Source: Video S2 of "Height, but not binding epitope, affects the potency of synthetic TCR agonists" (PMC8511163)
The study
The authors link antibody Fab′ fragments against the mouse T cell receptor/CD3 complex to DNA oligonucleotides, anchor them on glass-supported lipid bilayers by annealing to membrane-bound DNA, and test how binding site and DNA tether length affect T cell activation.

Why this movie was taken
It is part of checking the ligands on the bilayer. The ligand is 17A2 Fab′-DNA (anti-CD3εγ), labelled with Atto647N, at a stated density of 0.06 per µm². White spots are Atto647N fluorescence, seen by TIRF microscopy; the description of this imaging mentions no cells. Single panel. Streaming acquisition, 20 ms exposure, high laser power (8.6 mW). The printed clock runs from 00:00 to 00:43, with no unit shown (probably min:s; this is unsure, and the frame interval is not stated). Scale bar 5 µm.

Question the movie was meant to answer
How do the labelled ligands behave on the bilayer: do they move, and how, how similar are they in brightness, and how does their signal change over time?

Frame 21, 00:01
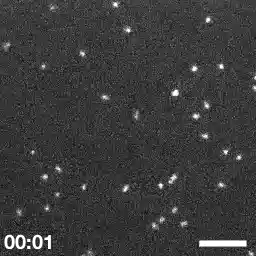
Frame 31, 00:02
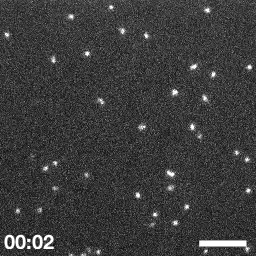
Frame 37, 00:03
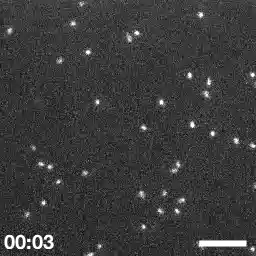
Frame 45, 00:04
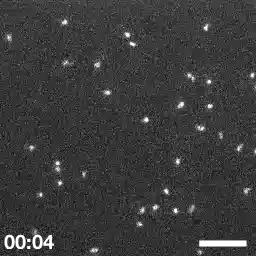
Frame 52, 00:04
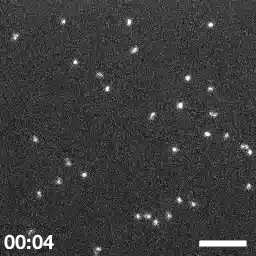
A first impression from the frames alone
Two ligands travel together at 0.5–1 µm for longer than free diffusion should allow, then become one spot. Frames: the sampled panels at frames 21–39 show two neighbouring signals that rotate and vary in spacing while their midpoint shifts about 2 µm. By frame 45 one compact spot of ordinary brightness remains, so the pair is never seen to part. Established: with D of 2–3 µm²/s each, relative diffusion is about 5 µm²/s. Two independent walkers staying within 1 µm for about 12 exposures (about 0.2 s) is roughly a sub-1% event, though many pairs were available. Inference: chance with unseen excursions, a swap with the nearby third ligand, a shared slow or bounded lipid patch, or a loose physical association. The spacing is far beyond Fab′-DNA reach, so a direct bond is not a good explanation.

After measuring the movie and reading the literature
Two ligands linger together briefly by chance
Two fluorescent ligands on an artificial membrane stayed within a micrometre of each other for about a quarter of a second, but independently wandering molecules at this density do the same in roughly a quarter to a half of simulated movies, and the pair ended because one signal went dark, not because the two merged.

The close pair is real, but one pair cannot carry the claim, and its ending was misread.

What was not testable comes first. Raw exposures and two-colour ligands are unavailable, identities are lost when a third ligand comes within about 1 um, and a single pair has low power. The results below therefore show that chance is sufficient, not that every weak interaction is absent.

The file holds 301 distinct exposures, about 14.5 ms apart by comparison with Video S1 and the supplement. Two ligands arrive separately from 1.2-1.8 um and stay 0.30-0.94 um apart for 16 exposures, about 0.22 s. At frame 40 the summed flux drops from about 8,200 to 3,920 and remains at one-dye level in 33 of 33 exposures. They did not become one: one signal was lost. Bleaching is the likely cause, since 273 of 275 17A2 particles bleached in one step on gel-phase bilayers; detachment is untested.

A preselected encounter would last this long only 0.45% of the time, so the first reader's sub-1% figure was sound. But a movie contains many encounters. With 40 independent, bleaching walkers, at least one such dwell appears in 24-47% of simulated movies, or 49% if the unresolved partner swap is allowed. Displacement correlation, midpoint diffusion and relative diffusion (3 of 3 measures) are ordinary for walkers selected for staying together.

On re-check I ran a counter that tolerates merging. It recovers the claimed pair and all 3 permanently tethered controls. The real movie has no more long runs (4 of at least 12 exposures) than four independent-walker movies (3-9).

Two measurements do not fit neatly. Detections 0.3-0.5 um apart are more frequent than in 7 of 7 simulations; spot splitting by blur and compression is a plausible but untested cause. The longest run, 98 exposures, is a separate bright particle that may carry two dyes. Neither is the claimed pair at 0.5-1 um, and neither shows attraction at that range.

The paper describes free monomeric Brownian diffusion and says that particles frequently cross paths on fluid bilayers. Chance co-tracking is an established caution (PMC5913388, PMC4643199). Verdict: real proximity, no merger, ordinary chance encounter; nothing new remains.

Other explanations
1. Partner swap within a chance cluster (a form of chance; perhaps a third likely). For: three ligands within about 1 um at u17-u20. Against: nothing decisive.

2. Shared slow or bounded lipid patch (about 3%). For: nothing specific. Against: midpoint D 1.4-2.2 is that of two free walkers; one-component fits in the paper.

3. Loose physical association (about 2%). For: p = 0.0045 for a preselected encounter; the preparation is heterogeneous (66.5% of fluorescence is Fab'-DNA). Against: ordinary displacement correlation; no excess of long runs; spacing far beyond molecular reach (established knowledge).

4. Merging into a dimer (under 1%). Against: one-dye flux afterwards. A quenched dimer cannot be strictly excluded.

5. Encoding double image (under 1%). Against: two-dye total flux, exposures not blends, ligands arrive separately.

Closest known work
PMC8511163 (source; passages opened): same ligand and experiment; states that particles frequently cross paths and accepts chance overlap. Differs: no pair-dwell analysis.

Nearest by concept: PMC5913388 (passages opened), which describes incidental colocalization of unassociated molecules, lifetime 19 ms within 220 nm. Same: chance co-tracking. Differs: receptors in cells, smaller radius.

PMC4643199 (passages opened): chance colocalization depends on density and confounds dimer calls. Differs: fixed cells, two colours.

PMC8490153, PMC4021860, PMC4704007: seen in search results only.

Left as new: nothing beyond one measured example.

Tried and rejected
- Duplicate or blended frames as the doublet's origin: rejected.
- Pair counts against time-shifted frames: ratio 0.48-0.79 at every distance. Not used; I judged the reference inflated by the same particle reappearing near itself.
- Same-frame pair counts, real against rendered: the real 0.3-0.5 um bin (43 pairs; 5.1 per 10,000) is above all 7 simulations (13-25 pairs; 1.7-3.0). This goes against a simple 'no excess' claim, which I withdraw. Real spots are blurred and compressed and may split into double detections, and one persistently bright particle is present; neither was tested as the cause. Bins from 0.5 um up were near or inside the simulated spread, except 0.5-0.75 um per pair (13.1 against at most 12.5).
- First automated dwell counter: found a tethered control in only 1 of 2 runs and split the claimed pair; replaced by the merge-tolerant counter.
- The longest real run in a check (98 exposures, u26-u123) is a different object: one bright particle, flux about 6,600-7,300 falling to about 5,000-6,000 and later about 4,200-4,500, lag-1 D 2.74. It may be a doubly labelled or paired ligand, or uneven illumination; I did not resolve this. It is not the pair claimed.
- Merging: rejected by flux.

